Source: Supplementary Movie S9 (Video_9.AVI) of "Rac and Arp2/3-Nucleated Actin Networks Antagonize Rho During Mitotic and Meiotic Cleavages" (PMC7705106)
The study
The authors alter the activity of the small GTPase Rac and of the Arp2/3 complex, which nucleates branched actin, in sea urchin embryos and sea star oocytes, and image actin, microtubules and Rho activity during mitotic and meiotic divisions.

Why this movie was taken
It compares two living oocytes of the bat star Patiria miniata during first meiosis, after maturation was induced with hormone. Left, labelled WT Rac: oocyte expressing wild-type Rac. Right, labelled T17N Rac: oocyte expressing dominant-negative Rac. Both also express Lifeact, shown in white (actin filaments), and tagged tubulin, shown in red (microtubules, including the meiotic spindle). Each image covers a 20 µm slab through the middle of the oocyte, taken at 0.5 µm steps. The caption gives 30 s between images and playback at 10 frames per second; the file has 18 frames. No clock or scale bar is visible in the frames supplied.

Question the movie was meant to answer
Does interfering with Rac change the position or behaviour of the spindle, the cortical actin, or the meiotic division, compared with wild-type Rac?

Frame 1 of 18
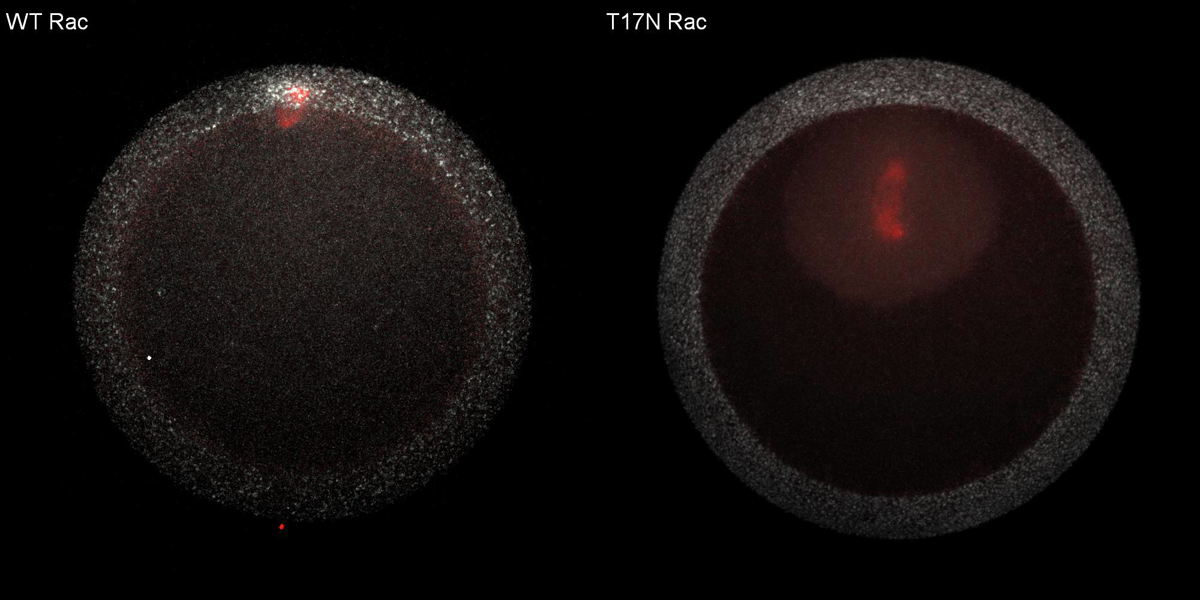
The bat star oocyte is preparing to divide very unequally. In sea stars, maturation hormone triggers breakdown of the germinal vesicle, the large nucleus near the animal pole. The meiosis I spindle then docks end-on at the nearby cortex, so that cytokinesis pinches off a tiny polar body and the egg keeps most of the cytoplasm. Rac, through WAVE, can switch on Arp2/3 to build branched actin. T17N Rac sequesters Rac's activators, so this comparison tests whether docking, cortical actin and division need that pathway.

The wild-type Rac oocyte already has its compact spindle at the animal cortex, one end outermost but leaning about 30° from the animal-vegetal axis. Lifeact-labelled actin is concentrated in bright patches around its outer end and is patchy elsewhere in the cortex.

The T17N oocyte holds a longer, bent spindle well away from the cortex, within a round tubulin-rich zone that is probably the former germinal vesicle region, since an intact nucleus normally excludes tubulin. Its cortical actin is finer-grained, without bright patches near the spindle, and weakens smoothly toward the vegetal side. The broad cortical band probably includes curved surface projected through the slab, so it does not measure cortical thickness.

The oocytes may differ in meiotic stage, so one frame cannot distinguish failed docking from delay.

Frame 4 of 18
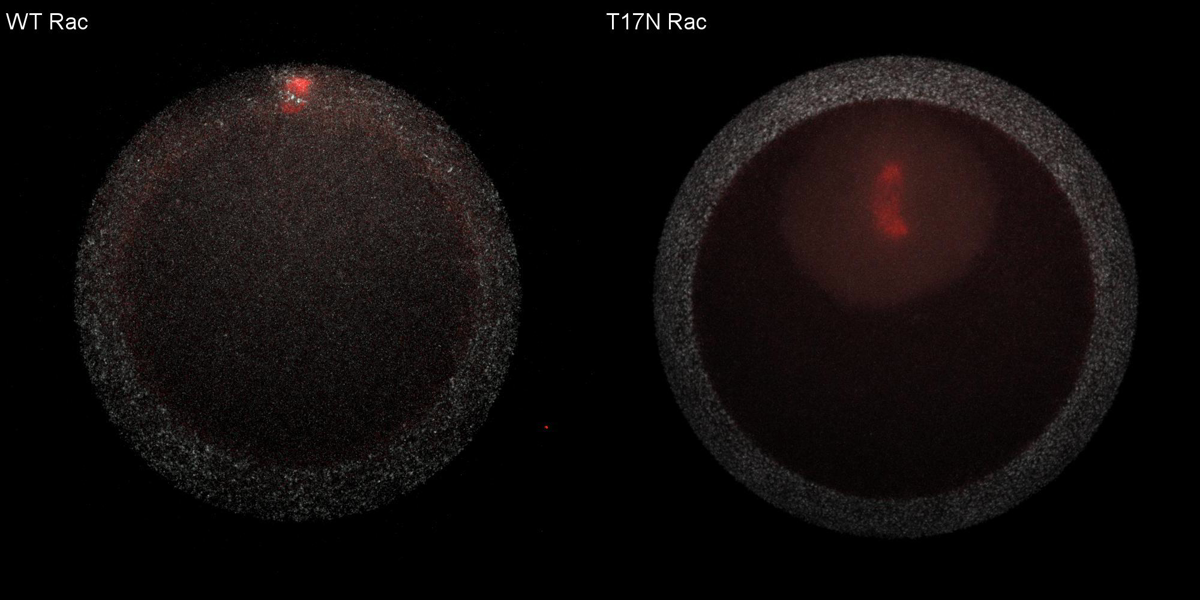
The wild-type Rac oocyte is dismantling its patchy actin around the docked spindle while cortical actin begins to build on the opposite side. Over 90 s the bright Lifeact patches over the outer spindle end dwindle to a few puncta beside the spindle middle, and the animal half of the cortex loses its contrast with the cytoplasm. Vegetal cortical actin meanwhile rises modestly above background. Bleaching cannot produce opposite changes in the two halves, so cortical actin is probably being remodelled from the vegetal side as meiosis I nears its end, although a focus shift could contribute.

The remaining puncta make the tubulin look split into a brighter outer mass and a smaller inner mass. They probably overlie one continuous spindle: in other wild-type oocytes from this study, similar patches sit beside or across the docked spindle well before a furrow forms. Polar body formation has not visibly begun.

The T17N oocyte changes little: its bent spindle stays deep, turning by a few degrees, with neither approach to the cortex nor pole separation, and its cortical actin keeps its fine texture. Ninety seconds is too short to tell arrest from delay.

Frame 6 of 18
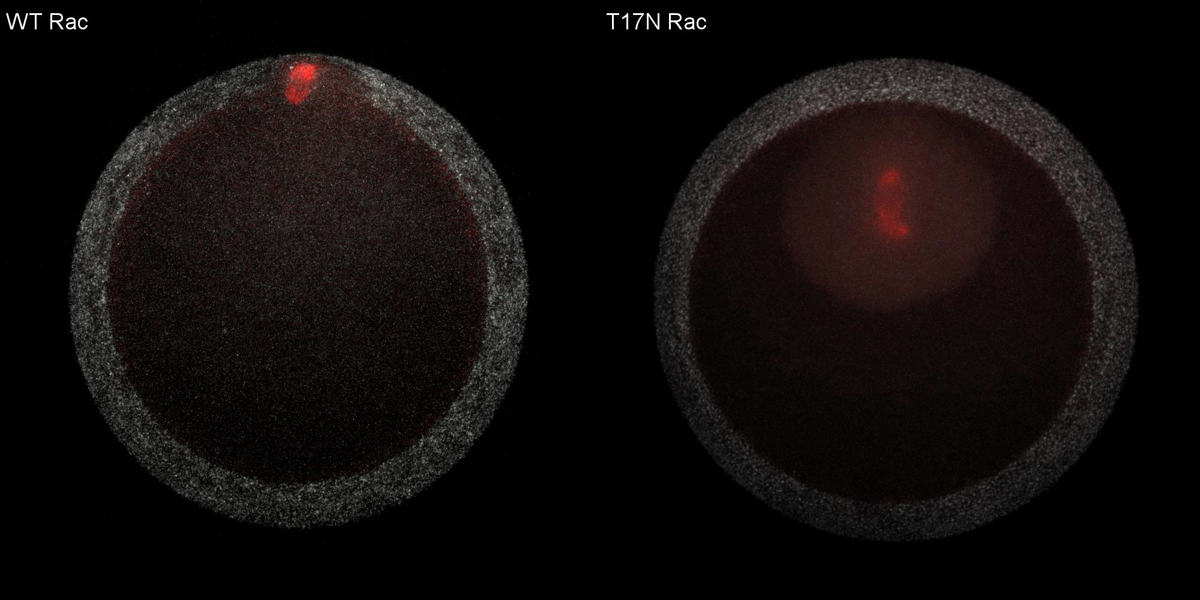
The wild-type Rac oocyte is rebuilding cortical actin almost everywhere except over its spindle, probably setting up polar body emission. Lifeact signal, already rising vegetally, strengthens there and fills in along the flanks, and by 60 s forms a fine, nearly continuous mesh that stops short of the animal pole. In sea star oocytes, a Rho- and myosin-driven contraction band travels from the vegetal to the animal pole as Cdk1 activity falls (PMC5636809). This recovery could be its actin counterpart, though Rho is unseen. The whole outline also grows by a few percent, so a focus shift probably contributes to the change. The actin-poor cap bulges slightly, as expected if pressure from the stiffer surrounding cortex pushes the weaker pole outward.

The puncta across the spindle vanish within 30 s and tubulin looks continuous from outer to inner end, fitting transient actin overlying one undivided spindle.

The T17N oocyte's bent spindle remains deep and its cortical actin fine-textured, with neither clearing nor bulging.

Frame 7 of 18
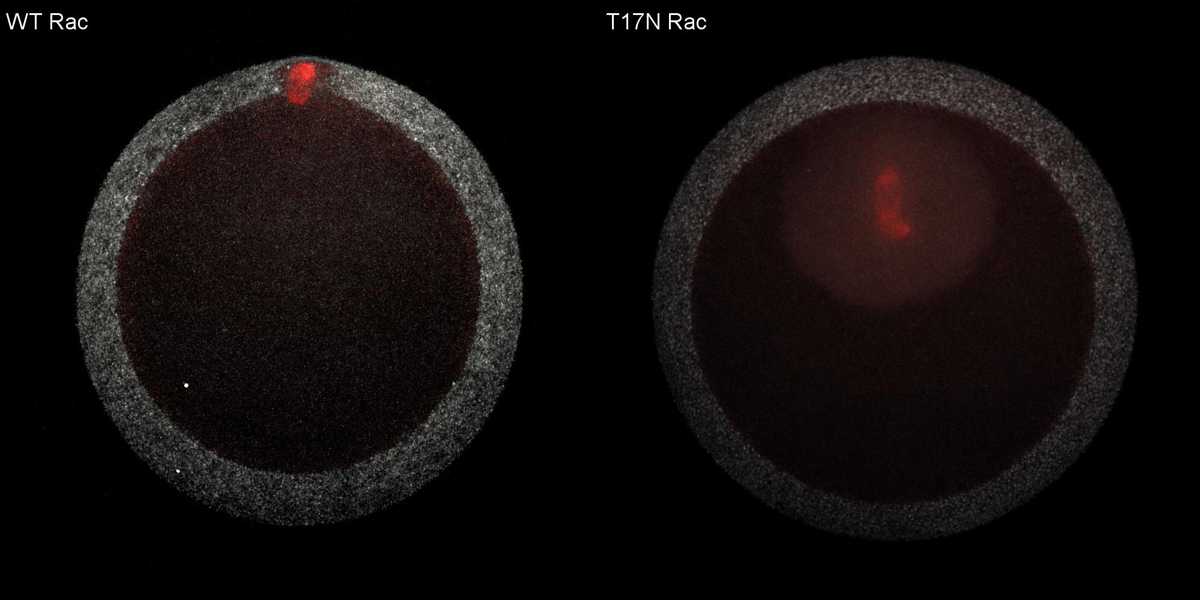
The wild-type Rac oocyte's actin recovery has closed in on the spindle from both sides, as a front moving from the vegetal to the animal pole. Within 30 s, Lifeact signal on the flanks and around the animal pole rises strongly, while the vegetal pole, which filled early, has stopped gaining and dims slightly. The wide actin-poor cap shrinks to a narrow gap around the spindle, so the gap is not a fixed exclusion zone.

The oocyte's outline also narrows slightly, mostly across its width, so it becomes a little more elongated along the animal-vegetal axis, with the pole still bulging. Together these changes suggest that the cortex is contracting as it fills with actin and squeezing cytoplasm toward the remaining weak spot. A Rho wave driving formins and myosin could do this, but a shift of the oocyte within the imaged slab could also narrow its profile.

The spindle stays docked and straightens slightly toward perpendicular. Tubulin remains continuous between its ends, with no furrow.

The T17N oocyte shows no equivalent actin recovery or change of shape, and its spindle stays deep. It may still be at an earlier meiotic stage.

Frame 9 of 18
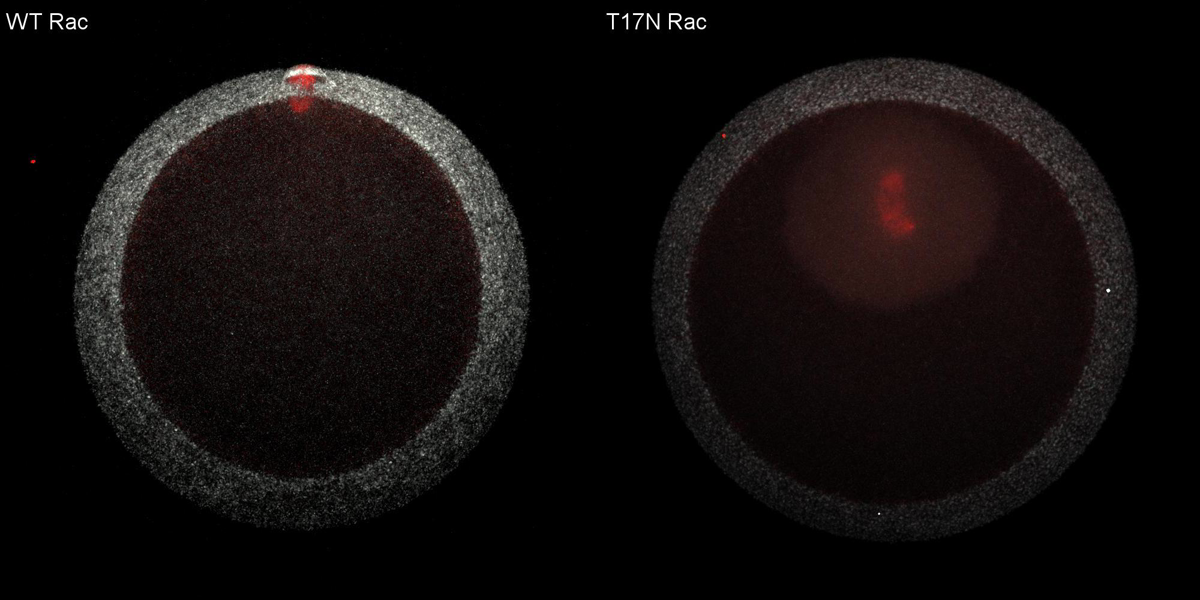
The wild-type Rac oocyte now assembles the contractile ring for its first polar body at the rim of the closing actin gap. Over 60 s cortical actin converges on the spindle: the gap first shrinks to a small oval with a thin Lifeact rim along the surface, then in the last 30 s that rim becomes a bright, broad arc crossing the outer half-spindle. Tubulin lies on both sides of the arc, which fits the far or near wall of an oblique ring encircling the spindle better than a cap over it. In other wild-type oocytes from this study, a similar actin ring encircles the spindle as the gap closes.

Tubulin also seems narrowed between its outer and inner masses, as in late anaphase, but cortical actin projected over the spindle could account for part of this waist.

Actin meanwhile keeps rising around the animal pole and falls vegetally, as expected behind a travelling band. The bulge at the animal pole lessens and the oocyte widens slightly.

The T17N oocyte's spindle stays deep and bent, turning slowly while its projected length falls, with no ring or bud; arrest and delay both remain possible.

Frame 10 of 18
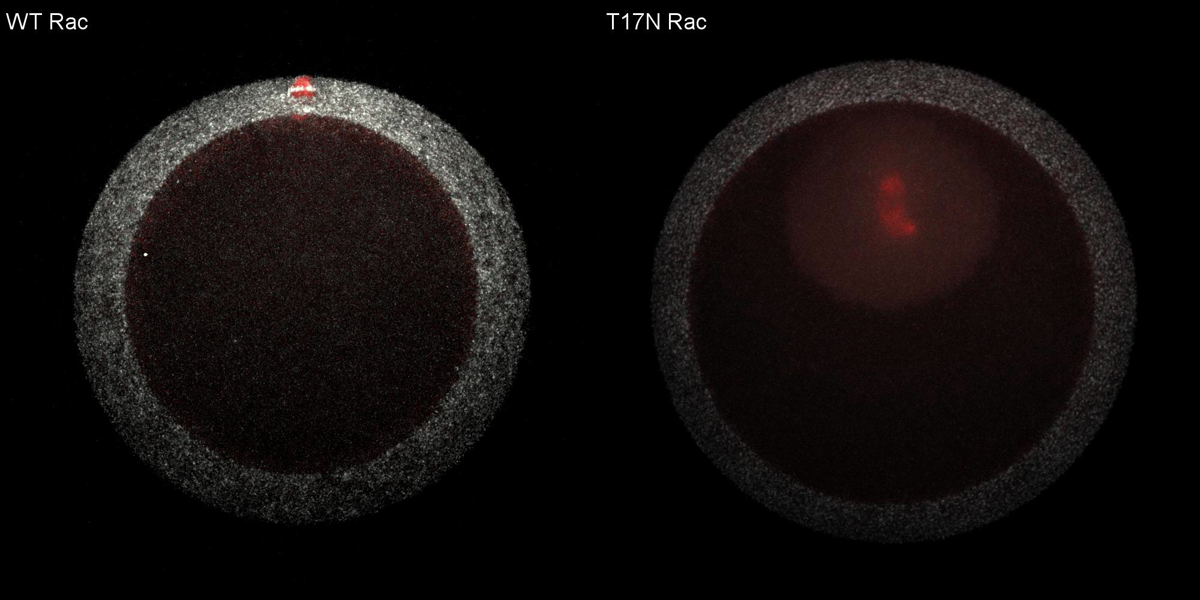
The wild-type Rac oocyte is constricting the neck of its first polar body. Within 30 s, the Lifeact arc becomes a shorter, straighter bar, about a quarter narrower, that crosses the tubulin. More tubulin now lies outside the bar as a dome, and a lens of tubulin lies just inside it. This fits a contractile ring viewed obliquely, with the bar as one wall and the lens showing through its opening, closing around the spindle as the outer pole is pushed out. Rho and myosin are unlabelled, and tubulin still passes through the ring, so abscission is not shown.

The inner tubulin mass shrinks to a faint remnant beside a bright actin spot. The inner half-spindle may be disassembling as anaphase ends, or it may have tilted or lost contrast beneath cortical actin.

The oocyte also shortens along its animal-vegetal axis without widening, so its peaked profile is gone and the animal pole is slightly flattened, as expected when a contraction wave arrives there; a focus shift could contribute.

The T17N oocyte still shows no division: its spindle remains deep and unsegregated, its axis turning a few more degrees.

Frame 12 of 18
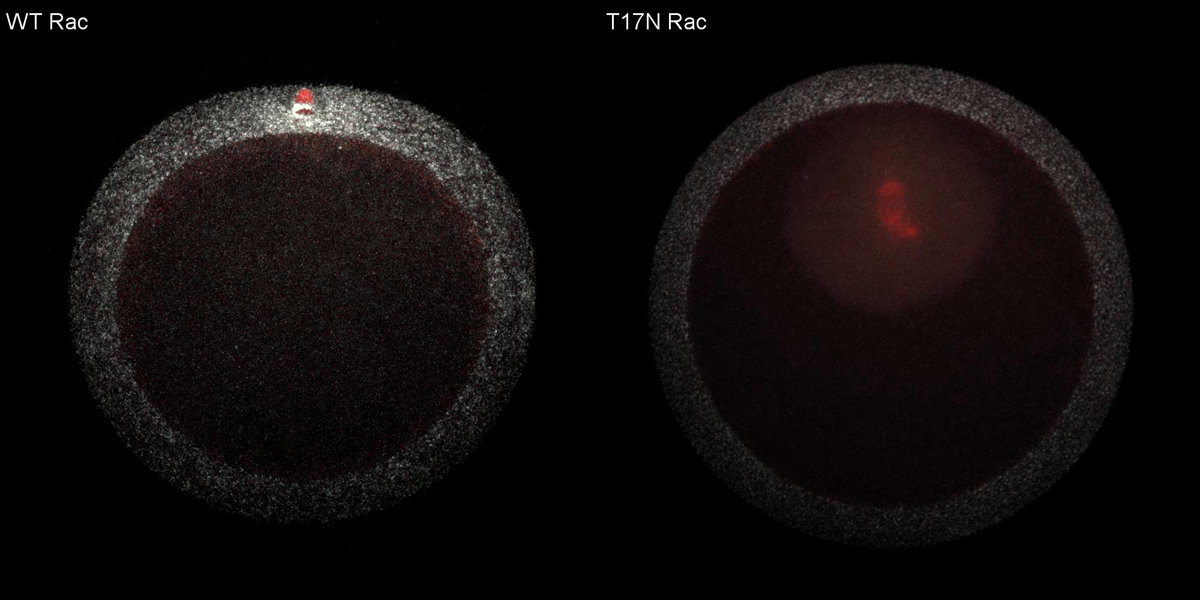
The wild-type Rac oocyte continues to constrict the polar body neck, gradually rather than in one snap. Over 60 s the Lifeact bar crossing the tubulin narrows by about a quarter and becomes more compact, supporting a closing contractile ring. The outer tubulin gathers into a narrow dome, and the tubulin lens within the ring's opening shrinks to a thin crescent, now edged by actin below as well as above. The deeper remnant fades out, probably as the inner half-spindle disassembles, though brighter actin could hide it. Tubulin still threads the ring, so separation is not shown.

Cortical actin falls throughout, by about half on the flanks but less around the neck, which is left as the strongest region. The T17N cortex dims far less over the same minute, so bleaching alone cannot explain this. The oocyte shortens along its animal-vegetal axis and widens slightly. A contraction wave ending at the animal pole would flatten it this way. However, the dome now lies just inside the outline and the animal cortical band looks broader, so the pole may also have tilted.

The T17N oocyte shows no division: its bent spindle remains deep while turning obliquely, its outer end slightly farther from the cortex than at the start.

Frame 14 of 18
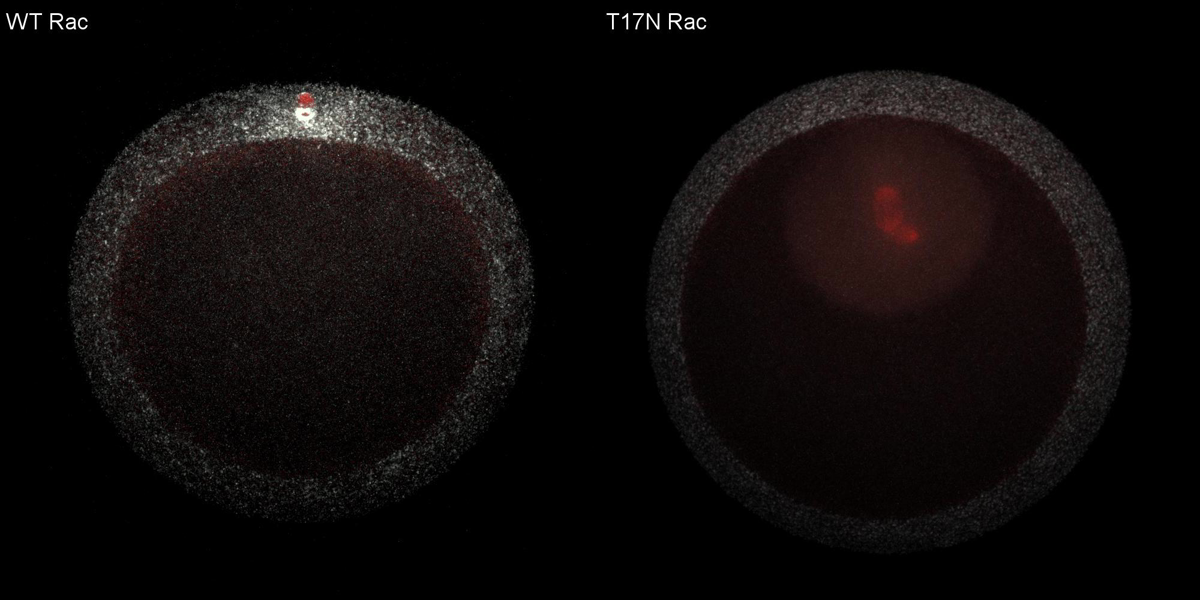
The wild-type Rac oocyte is closing its contractile ring down onto the last spindle microtubules passing through the neck. Lifeact actin now encircles a small spot of tubulin, which shrinks over 60 s to about 40% of its width, mostly in the first 30 s. During that step the ring's outer width hardly changes and its sides fill in, so actin is probably building inward; afterward the outer edge draws in as well. The tubulin is probably residual spindle rather than a large mitotic-style midzone, which is suppressed in normal sea star meiosis I (PMC12542822).

The outer tubulin mass rounds up and shrinks slightly, as expected when the outer half-spindle is packed into a polar body. Tubulin remains in the opening, so the bridge is not shown to be cut.

The ring is seen more face-on, the polar body lies further inside the outline and the animal cortical band broadens while the pole stays flattened. All favour a tilted or flattened pole over real cortical thickening.

The T17N oocyte drifts slightly and its spindle axis turns by about 9° more. The bent spindle stays deep, with no ring or actin focus.

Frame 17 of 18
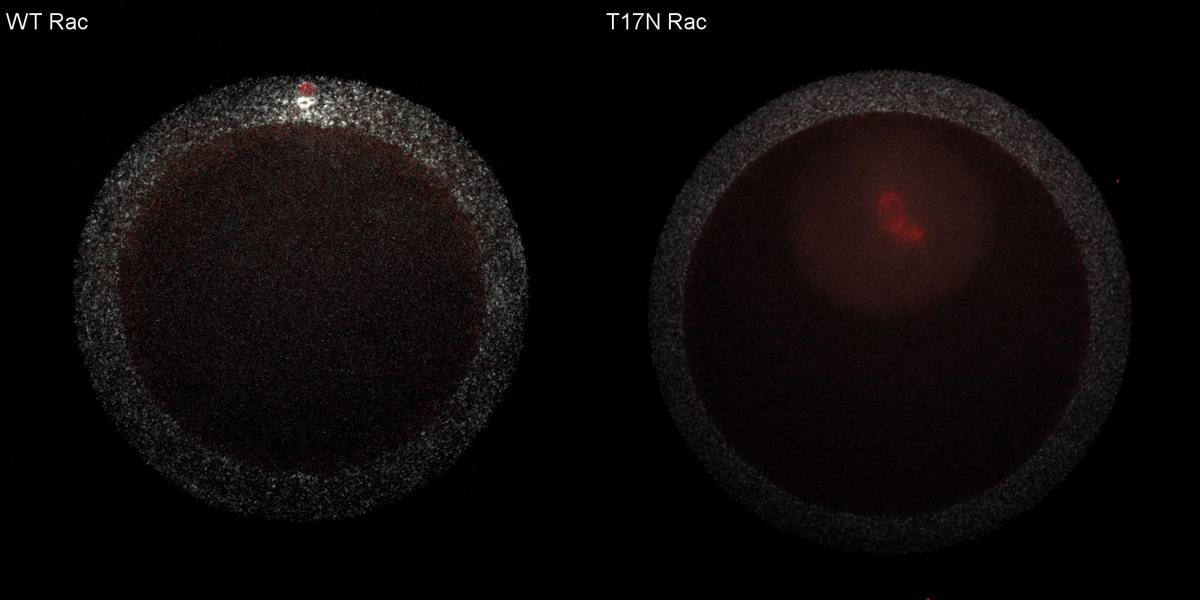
The wild-type Rac oocyte has nearly closed its contractile ring and is relaxing the cortex around it. Over 90 s the Lifeact ring narrows by roughly a fifth but stays a distinct loop. Its signal declines modestly as the surrounding cortex dims too, so ring disassembly is not shown. The tubulin spot inside hardly narrows further and becomes flat and faint. Residual spindle microtubules may be resisting closure, or the opening may simply be too small to resolve. A tubulin trace remains, so abscission is not shown. Tubulin in the polar body loses about a third of its signal and becomes grainier, probably as its half-spindle disassembles.

Animal cortical actin also loses its broad enrichment, leaving a more even cortex with a small focus beneath the neck. The oocyte narrows, lengthens slightly and becomes nearly circular, its animal pole less flattened, and the animal band thins. This fits recovery after the contraction wave, and supports flattening or tilt over real thickening earlier.

The T17N oocyte's spindle stays deep and undivided, but it is not still: its axis turns a further 9° or so and its outer end lies slightly deeper than before. Eight minutes without approach suggests a docking defect, but an earlier meiotic stage remains possible because wild-type docking preceded the movie.

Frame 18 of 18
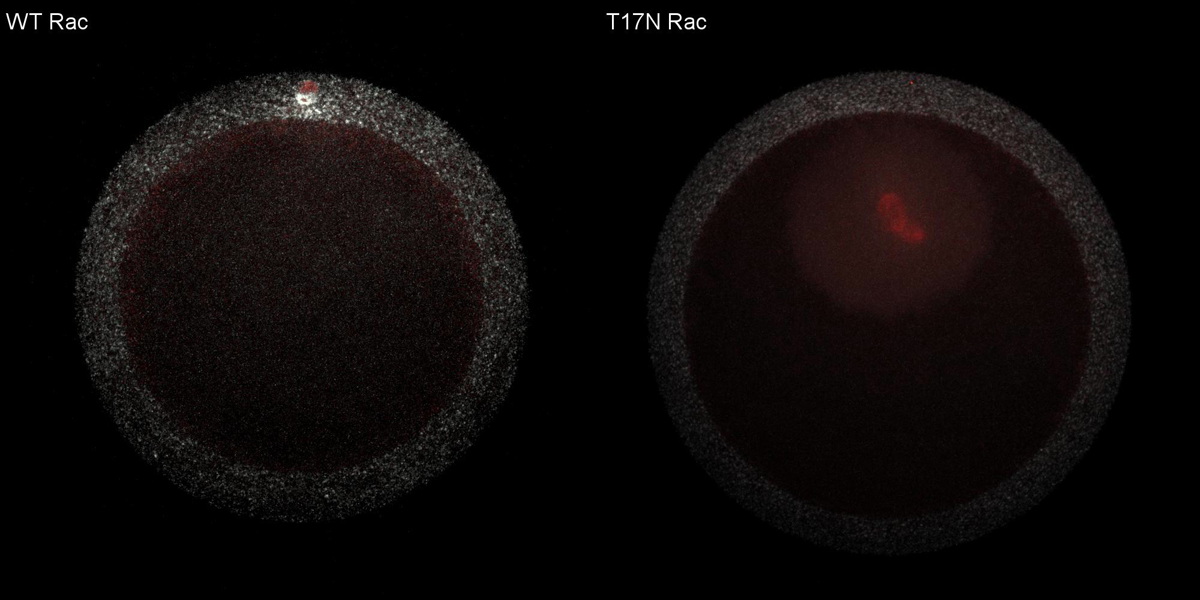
The wild-type Rac oocyte ends the movie holding a nearly closed polar body neck, probably around residual spindle microtubules that await abscission. The Lifeact ring keeps its width and is compact and bright around a small tubulin spot, with no sign of sustained actin loss. Polar body tubulin becomes fainter and more irregular, continuing the probable disassembly of its half-spindle. The oocyte lengthens very slightly, consistent with its recovery after contraction.

The T17N oocyte's spindle remains bent, deep and undivided within its round tubulin-rich zone after about 8.5 min. It now lies obliquely, its axis turned by roughly 45° since the first frame and its outer end slightly farther from the cortex. This fits a need for Rac in bringing the spindle to the cortex or holding it there, perhaps through Arp2/3-built actin; in pig oocytes, inhibiting Rac1 also leaves most spindles away from the cortex (PMC5046063). However, the cell also shows no cortical contraction, so it may not have entered anaphase I. One pair of oocytes, without the earlier history, cannot separate failed docking from a delayed meiotic stage, nor test whether Rac is needed for the ring itself.

